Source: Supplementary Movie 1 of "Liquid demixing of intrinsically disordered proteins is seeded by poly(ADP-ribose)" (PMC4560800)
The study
The authors damage DNA along a line in the nuclei of living human cells with a laser, and test how proteins with disordered, low-complexity regions behave there, and whether poly(ADP-ribose), a polymer made by PARP enzymes at DNA breaks, plays a part.

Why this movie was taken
It belongs to the first set of experiments, which follow the disordered RNA-binding protein FUS after laser damage. Human U-2-OS osteosarcoma cells, pre-sensitized with BrdU, express GFP-tagged full-length FUS (green; brightness shows where the tagged protein is). The laser is a pulsed 355 nm UV-A beam. The caption names no inhibitor, so this is probably the condition without PARP inhibitor. Single panel, one fluorescence channel. Frames are 15 s apart, covering the first 15 min after irradiation (60 frames); no frame from before irradiation is mentioned. No clock or scale bar is printed.

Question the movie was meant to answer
Does the distribution of GFP-FUS in the nucleus change after laser damage, and if so, where and over what time?

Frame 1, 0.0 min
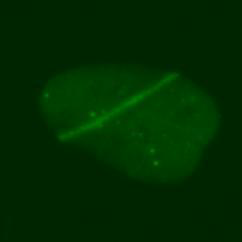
FUS, an RNA-binding protein, has already gathered on the damaged chromatin in this living U-2-OS nucleus: GFP-FUS forms a narrow stripe crossing the nucleus from edge to edge, clearly above the nucleoplasm on both sides. FUS normally shuttles but resides mostly in the nucleus, working in transcription and splicing, and here it fills the nucleoplasm diffusely while the cytoplasm is nearly empty. A few small foci lie away from the stripe; they could be nuclear bodies such as paraspeckles, but one label cannot identify them.

BrdU in the DNA makes it break under the UV-A beam, so lesions are confined to the laser path. In other work, PARP1 binds such breaks and builds poly(ADP-ribose) within seconds. This charged, RNA-like polymer can bind the arginine/glycine-rich (RGG) regions of FUS, and the prion-like N-terminal region could then help more FUS self-associate. That is the likely route here, though PAR itself is unseen.

With no pre-irradiation frame, the start of recruitment is missed; the stripe's match to a straight laser path argues against a pre-existing structure. The nucleoplasm still holds plenty of FUS, so the experiment now asks whether that pool keeps feeding the stripe, and how long FUS stays.

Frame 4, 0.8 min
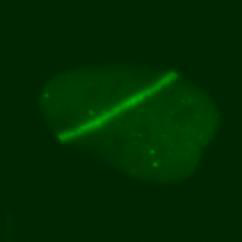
FUS is still moving from the nucleoplasm onto the damaged chromatin: within 45 s the stripe brightens along its whole length by about half, while the nucleoplasm dims. Bleaching could dim the nucleoplasm but not brighten the stripe, so existing GFP-FUS is being redistributed; new synthesis would be far too slow. The nucleoplasm near the stripe and in the smaller part of the nucleus has lost about a quarter of its signal, the far end of the larger part only a tenth or so, as expected if mobile FUS diffuses in and is trapped, with the nearest supply used first.

The focus beside the stripe fades, and so does the body at the nuclear rim, while the pair deep in the larger part persists better. The fading bodies may be giving up FUS as the pool around them falls, though drift out of focus could look the same.

The stripe keeps its path and becomes slightly thicker. Each 15 s step adds less than the one before, so loading is already slowing but has not reached a plateau. Continued loading fits binding sites still outnumbering bound FUS, probably on PAR chains, perhaps with FUS self-association adding more.

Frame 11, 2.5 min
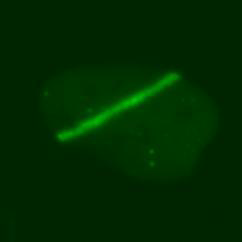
FUS has stopped accumulating on the damaged chromatin: arrival and release are now roughly balanced. The stripe brightens with a half-time of about 0.5 min, gains little after about 1.8 min and is flat from about 2.0 min. The nucleoplasm levels off at the same time, after losing a third to nearly half of its first-frame signal. Within the larger part of the nucleus the drainage has evened out, as expected if distant FUS has now diffused toward the damage too, but the smaller part stays the most drained, as expected of a smaller supply feeding the same stripe.

The plateau probably reflects a shrinking free pool, binding sites filling up, or release catching up with arrival. PARG, the enzyme that degrades PAR, may also be limiting the sites, but none of this can be separated here.

Two stretches of the stripe stay brightest, probably where more damaged chromatin lies in the light path. The stripe is slightly thicker with less even edges but has not spread into the nucleus, so FUS remains tied to the lesions or to a local assembly there.

The focus beside the stripe and the body at the nuclear rim lose roughly 40% of their excess by about 2 min, much as the nucleoplasm around them does. These bodies therefore probably exchange FUS with the shared pool rather than storing it, although drift in depth is not excluded.

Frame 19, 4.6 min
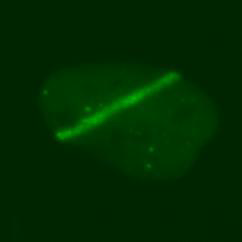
The balance has tipped from holding FUS to releasing it. The stripe holds near its peak until about 3.3 min, then dims, losing about a quarter of its excess over the nucleoplasm by 4.6 min. The loss is uneven: one end keeps about nine tenths of its peak, the other end and the stretch between the two brightest parts only about four fifths. The nucleoplasm brightens at the same time, and it does so first in the smaller part and next to the stripe while the far end of the larger part has barely recovered. Bleaching would dim everything, so FUS is returning to the mobile pool from the lesions outward. Most still sits on the damaged chromatin.

PAR removal by PARG is one likely cause. In other U-2-OS stripe experiments a PARG inhibitor prolonged FUS enrichment, but FUS outlasted PAR because its prion-like region kept it assembled [PMC12236490, preprint]. Release here could therefore be set by loosening of that self-association, after binding sites have gone. The stripe is also slightly broader, which could reflect local chromatin loosening.

The focus beside the stripe regains its brightness and its fainter neighbour, visible at the start, reappears. This fits bodies refilling as the pool recovers, but movement into focus remains possible. The paired foci in the larger part of the nucleus drift apart, so those bodies move independently.

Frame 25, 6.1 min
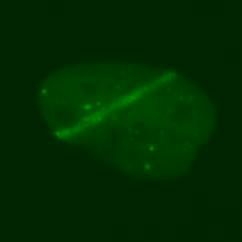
FUS is now clearly leaving the damaged chromatin and refilling the nucleoplasm. The stripe dims steadily along its whole length, including the two stretches that held most FUS; half of its peak excess is gone by about 5.6 min and about 60% by 6.1 min. The nucleoplasm brightens on both sides, which strengthens the case for release over bleaching. It has almost regained its first-frame level near the stripe and in the smaller part, but only about four fifths of it at the far end of the larger part, so released FUS spreads outward over minutes. The stripe fades in place at nearly constant width, without a bright rim, so FUS is lost throughout it rather than peeling off its edges, and unbinding or loss of binding sites probably sets the pace. PAR removal by PARG could drive this, but PAR is not seen here.

The focus beside the stripe and its small neighbour become clearer, and the distant foci also brighten modestly. Recovery at several separate sites favours refilling from a shared FUS pool over each body drifting into focus, though a whole-nucleus focus shift could contribute.

Dark, rounded areas stand out again as the nucleoplasm refills; they are probably nucleoli, which contain little FUS. Substantial FUS still marks the lesions, so clearance is incomplete, and its loss does not show that the DNA is repaired.

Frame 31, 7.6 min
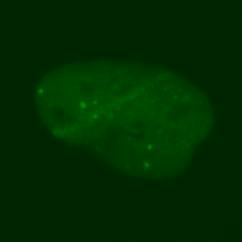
FUS has now almost completely left the damaged chromatin. The stripe dims at every step and by 7.6 min about a tenth of its peak excess remains, mainly near the middle and at the nuclear edge in the smaller part of the nucleus, while the far end has nearly merged with the refilled nucleoplasm. The nuclear bodies stay sharp throughout, so loss of focus cannot explain the fading, and the brighter nucleoplasm again points to release rather than bleaching.

Binding sites or FUS-FUS contacts are probably disappearing faster than new ones form. The assembly is reversible, with no sign of FUS hardening into a lasting aggregate along the lesions. It is also shorter-lived than in a comparable U-2-OS experiment, where wild-type FUS stayed enriched for the full 10 min and only mutants with a defective prion-like region vanished by about 7.5 min [PMC12236490, preprint]; dose and expression level could account for that difference.

A compact focus emerges within the stripe's path from about 6.4 min and persists as the FUS around it disperses. The stripe already bulged near this site at 0.0 min, so a nuclear body masked by the stripe is more likely than a new one; its persistence suggests that FUS is held differently than at the lesions.

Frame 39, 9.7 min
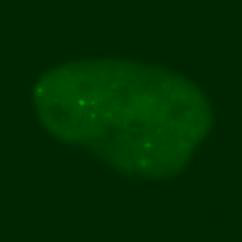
FUS has finished leaving the damaged chromatin, so its visible enrichment there was transient, and the loss does not stop at the level of the surroundings. The last traces, near the middle of the nucleus and at its edge, are faint by 8.4 min and gone by about 9 min. Signal along the path keeps falling after that, while the nucleoplasm beside it stays nearly constant, so by 9.7 min the former stripe is on average slightly below its flanks. The difference is still too small to trace as a continuous dark line, and GFP-FUS otherwise fills the nucleoplasm again apart from the probably nucleolar areas.

Few PAR-dependent binding sites probably remain, although turnover of FUS below this contrast could continue. Breaks may still persist without holding FUS. The farthest part of the nucleus is the last to refill, reaching about its first-frame level only now, whereas the smaller part ends about a fifth above it. That fits FUS having been drawn from the nearby pool before the first frame, though a change in depth could contribute.

The nuclear bodies outlast the stripe, including the focus in its former path, which fits a separate, more stable way of holding FUS. One distant body becomes more diffuse while its neighbours stay compact, probably from drifting in depth, though it may be losing FUS.

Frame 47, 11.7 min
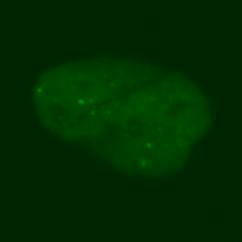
The damaged chromatin has gone from holding FUS to holding less of it than its surroundings. The small deficit deepens gradually from about 10 min, shows as a narrow, straight dark track by about 11.2 min, and at 11.7 min leaves the path about 15% below the nucleoplasm on either side. The track is clearest from the central nuclear bodies to the nuclear edge and continues faintly between those bodies toward the opposite side, so it follows most of the former stripe; its straightness argues against a nucleolus. Laser bleaching is unlikely, because mobile FUS had filled and left this region since.

Losing PAR alone should only return FUS to the nucleoplasmic level, so something probably also removes its usual partners or keeps it out. In other work, RNA-binding proteins of this kind reach laser tracks within a minute and are excluded from them within 10 to 15 min [PMC4813173]. Silenced transcription near breaks, with loss of nascent RNA, could take away FUS binding sites; altered chromatin packing is another possibility.

The distant body that had blurred becomes compact again around 10.4 min, favouring drift in depth over loss of FUS. The other bodies hold similar sharpness, so better focus does not readily explain the track.

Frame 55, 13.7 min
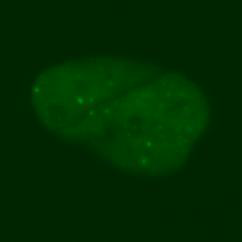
FUS is becoming further depleted from the damaged chromatin. The dark track is darker and more continuous than at 11.7 min, with the path now about a fifth below its flanks. The strongest deepening, until about 12.5 to 13 min, is in the stretch toward the nuclear edge beyond the central bodies; the fainter part that passes between those bodies toward the opposite side changes less. The match to the former stripe strengthens the case that the depletion belongs to the irradiated chromatin.

Mobile FUS filled and left this region within minutes, so a deficit that deepens this late, while the nucleoplasm on either side stays nearly constant, is not bleaching left over from the laser. Something in the chromatin itself probably changes slowly, either losing nascent RNA and other FUS partners as transcription is silenced, or becoming less accessible. A single label cannot separate these.

The nuclear bodies flanking the track remain compact, so the depletion does not dissolve them.

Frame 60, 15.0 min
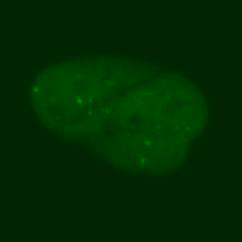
The damaged chromatin remains depleted of FUS to the end of the movie, and the depletion has nearly levelled off. The dark track keeps its path from 13.7 to 15.0 min and ends about 20 to 25% below the nucleoplasm beside it, with only a slight further deepening; its fainter continuation past the central nuclear bodies persists too. Mobile FUS could refill this strip within minutes, so a deficit that holds this long suggests a lasting local state, probably few FUS partners such as nascent RNA, or chromatin that admits less FUS. The nuclear bodies stay in place, and the nucleoplasm beside the track is nearly unchanged.

Over 15 min, FUS therefore moves through enrichment, release and depletion at the lesions: rapid loading to a plateau at about 2 to 3 min, release largely complete by about 8 min, then a fall that runs on past the surrounding level at about 9 min and shows as a clear track from about 11 min. The early phase fits transient PAR binding, but only blocking PARP could test that, and this movie shows neither PAR nor repair.

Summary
FUS, a mostly nuclear RNA-binding protein, exchanges between a mobile nucleoplasmic pool, nuclear bodies and, after damage, the lesions. GFP-FUS already marks the laser path at 0.0 min, then builds up with a half-time of about 0.5 min while the nucleoplasm drains, nearest regions first, so existing protein is being redistributed. Loading reaches a plateau at about 2 to 3 min. The stripe dims from about 3.3 min, loses half of its excess by about 5.6 min and nine tenths by 7.6 min, as the nucleoplasm refills, again nearest regions first. The path does not settle at the surrounding level: it crosses it at about 9 min and keeps falling. A dark track is clear by about 11.2 min, deepens by 13.7 min and persists to 15.0 min.

In other work, PARP1 reaches breaks within seconds, PAR recruits FUS through its RGG-rich C-terminal part, and a PARG inhibitor prolongs FUS enrichment; the prion-like region keeps FUS assembled after PAR has gone [PMC12236490, preprint]. The rise and fall fit that sequence, but the time of release need not be the time of PAR removal. Loss of RNA partners or altered chromatin may explain the late depletion. Neither PAR nor RNA is visible here.

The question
Yes, GFP-FUS changes its distribution after damage, and the movie answers where and when clearly for this one nucleus. FUS concentrates along the laser path, peaks at about 2 to 3 min, is largely released by 7.6 min, and is depleted along most of the same path at 11.7 and 15.0 min, ending about 20 to 25% below the nucleoplasm beside it. Opposite changes in stripe and nucleoplasm, during both loading and release, argue against bleaching.

The onset is missed because no pre-irradiation frame is available. Total signal dips by about 12% during loading and then recovers, so image scaling or depth affects the amounts; the times are safer. One cell cannot show how typical the timing is, and without a PARP-inhibited comparison or a PAR marker, the movie does not show that PAR causes recruitment.

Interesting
First, the damaged chromatin ends with less FUS than its surroundings. In other work, similar RNA-binding proteins are excluded from laser tracks within 10 to 15 min [PMC4813173]. The chromatin may have lost nascent RNA through local silencing, or become less accessible. I am fairly sure of the depletion and unsure of its cause. Nascent RNA labelling, transcription inhibitors and an inert GFP control would separate these explanations.

Second, the nuclear bodies outlast the stripe, and some dim during loading and brighten during release, roughly in step with the nucleoplasm around them. They probably draw on the same FUS pool but hold it differently, perhaps through RNA. The persistence is clear; the exchange is only suggestive because the bodies drift. Z-stacks, a paraspeckle marker and FRAP at both sites would test it.

Third, the lesions visibly drain the nucleoplasm, by a third to nearly half of its first-frame signal, so damage could temporarily deprive FUS of its RNA-processing roles elsewhere. I am confident of the dimming, but much less so of any functional cost. Varying laser dose and FUS level, including endogenously tagged FUS, while measuring transcription and splicing away from the stripe would test this.

